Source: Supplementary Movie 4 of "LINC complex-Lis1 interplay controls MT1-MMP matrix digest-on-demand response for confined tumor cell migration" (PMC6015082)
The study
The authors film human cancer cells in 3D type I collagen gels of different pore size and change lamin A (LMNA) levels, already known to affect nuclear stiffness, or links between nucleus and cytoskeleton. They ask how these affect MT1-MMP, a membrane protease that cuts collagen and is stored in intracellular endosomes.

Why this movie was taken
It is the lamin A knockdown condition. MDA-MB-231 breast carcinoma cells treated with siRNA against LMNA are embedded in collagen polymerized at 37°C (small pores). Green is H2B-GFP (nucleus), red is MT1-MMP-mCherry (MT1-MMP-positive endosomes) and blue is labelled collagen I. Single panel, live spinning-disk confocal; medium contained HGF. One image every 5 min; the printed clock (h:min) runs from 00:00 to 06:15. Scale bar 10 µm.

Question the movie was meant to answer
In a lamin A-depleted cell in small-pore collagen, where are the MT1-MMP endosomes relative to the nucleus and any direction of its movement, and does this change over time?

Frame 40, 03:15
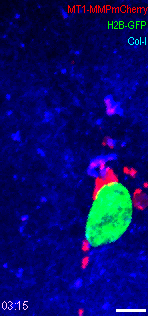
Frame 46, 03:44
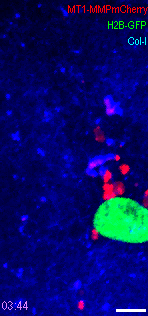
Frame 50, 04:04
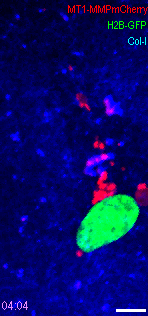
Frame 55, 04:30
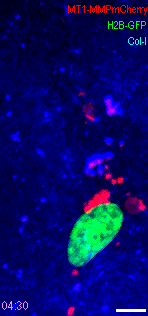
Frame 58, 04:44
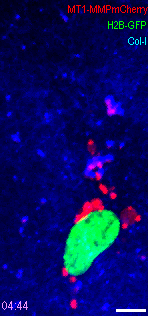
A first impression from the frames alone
The nucleus may flip end-for-end, so its former hook-side end leads when the cell resumes its original direction. Seen: between 03:15 and 03:44 the original leading tip swings sideways and chromatin-poor areas swing the same way. A small dark area near the hook-side pole appears to end up at the opposite side pole. The turn continues in the same sense, and by 04:04 a tapered end points onward again. Inference: followed in one sense, the turn is well over 90°, so the tip leading after 04:15 would be the former hook-side pole. The cell would then keep its direction while the nucleus is turned over. The notes record the swing but not this exchange of poles. Established: nuclei can rotate through LINC complexes and dynein. Whether low lamin A favours it in 3D is open. Later reshaping and tilt weaken the landmark reading.

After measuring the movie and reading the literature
Nucleus probably turned over as its cell paused
In the one lamin A-depleted cell filmed, the nucleus probably turned about 130-150 degrees while the cell paused beside a collagen clump, so its former rear end likely became the leading tip, but a nucleus in the unmanipulated control movie also turned strongly, so nothing here links the turning to lamin A.

The nucleus of the one lamin A-depleted cell probably turns over, but the last part of the turn is inferred. The test that would settle it, a marked pole or fast z-stacks, cannot be run on this file. Comparing chromatin directly before and after the event recovers nothing (best r 0.24), and several multi-frame matches disagree with the turn.

What is seen: the cell pauses just past a hook-shaped collagen clump. Between 03:15 and 04:20 the outline axis sweeps about 160° in one sense, fastest between frames 45 and 46. The chromatin-poor areas go with it. Matching neighbouring frames, normalised for shape and searched over the full circle, gives same-sense or zero steps that sum to 150°, about 100° of it by frame 47. A path fit with two-frame gaps gives 130°, and three quiet windows of the same cell give about zero. The fit keeps 120-140° when any of frames 44-49 is left out, but without frame 48 it nearly ties with no net turn, and without frame 50 an implausible jump is marginally preferred. The frame edge cuts the nucleus in frames 46-48 and much of the green is saturated.

The cell itself does not appear to turn. The main MT1-MMP cluster stays on the hook side and the small front endosome near the lower-left tip. I infer that the nucleus turns within a persisting front-rear axis and that its former hook-side pole most likely leads afterwards (about 70%). 'Over 90°' is better supported than the exchange of poles; 180° is not shown.

Cause and mechanism are untested. A lamin A link is not supported: there is one depleted cell, and in 1 of 5 other movies, the unmanipulated small-pore control, chromatin also turns, about -150° in frames 35-46, with a nearly fixed outline axis. The large-pore movie is a tentative second case. The DN-KASH and siLis1 nuclei turned little in the windows tracked.

I found no report of it in the paper. Its analysis uses the direction of nuclear displacement, and Fig. 2i shows only the first hour of this movie. Searches of the review file and supplement found nothing; the other figure images were not opened.

Nuclear rotation by dynein and microtubules is known; a review of confined migration that I opened cites it. What is left as new is one probable pole exchange in 3D collagen: a new case of a known kind.

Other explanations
(1) Reshaping, the outline re-elongating on a new axis with little chromatin rotation. For: roundest at f44-45. Against: chromatin turns 10-45° per step with the outline. ~8%. (2) Out-of-plane tumble or roll. For: texture changes so much that before-after matching fails. Against: area steady when unclipped, spot followed to f47. As a contributor ~35%, as sole cause ~10%. (3) Swing out and back, so the original tip leads again. For: rigid 47-49 match -66°, 47 to 49-52 match -100°, near tie for net 0° when f48 is dropped. Against: 47-48 and 48-49 shape-normalised matches and the outline go forward; full-data score for net 0° is 0.59 below the best. ~10%. (4) Whole cell turning. Against: endosomes keep their positions. ~2%.

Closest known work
Nearest opened: PMC12867410 (keyword passages only), review of nuclear mechanics in confined migration. Its only 'rotat' hit is a reference, Wu et al. 2011 'How dynein and microtubules rotate the nucleus' (title only). Same: nuclei can rotate. Left as new: a probable exchange of leading and trailing poles during a pause in 3D collagen with endosome polarity kept, in one cell. PMC6015082 (source, passages read): same movie, endosome and centrosome position, no nuclear rotation found. PMC9376816 (opened by keyword): lamin A/C and nuclei passing slender obstacles and collagen fibres; deformation, no nuclear rotation found. PMC6627020 and PMC11338266: seen only as search openings, nuclear reshaping in 3D confinement. From memory, unverified: Levy & Holzbaur 2008 (dynein-driven rotation in motile fibroblasts) and Ji et al. 2007 (rotation in lamin-deficient fibroblasts).

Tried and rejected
Direct before-after texture matching: failed. Multi-frame matches from f45-47: weak and contradictory. Rigid matching: ambiguous at 47-49 and 49-51. Single-spot landmark beyond f48: not identifiable. Movie 1 cumulative totals up to -615°: not trusted, some steps score 0.47-0.6; its path fits vary (-70°, -150°, -30°, -260° in successive, partly overlapping windows) and the -150° fit includes one -70° step. Movie 2 fits with a 170° or -90° step: not trusted. My first report's 155° included one step too many or too few in its frame count; the 13 steps f40-53 give 150°. Lamin specificity: dropped.

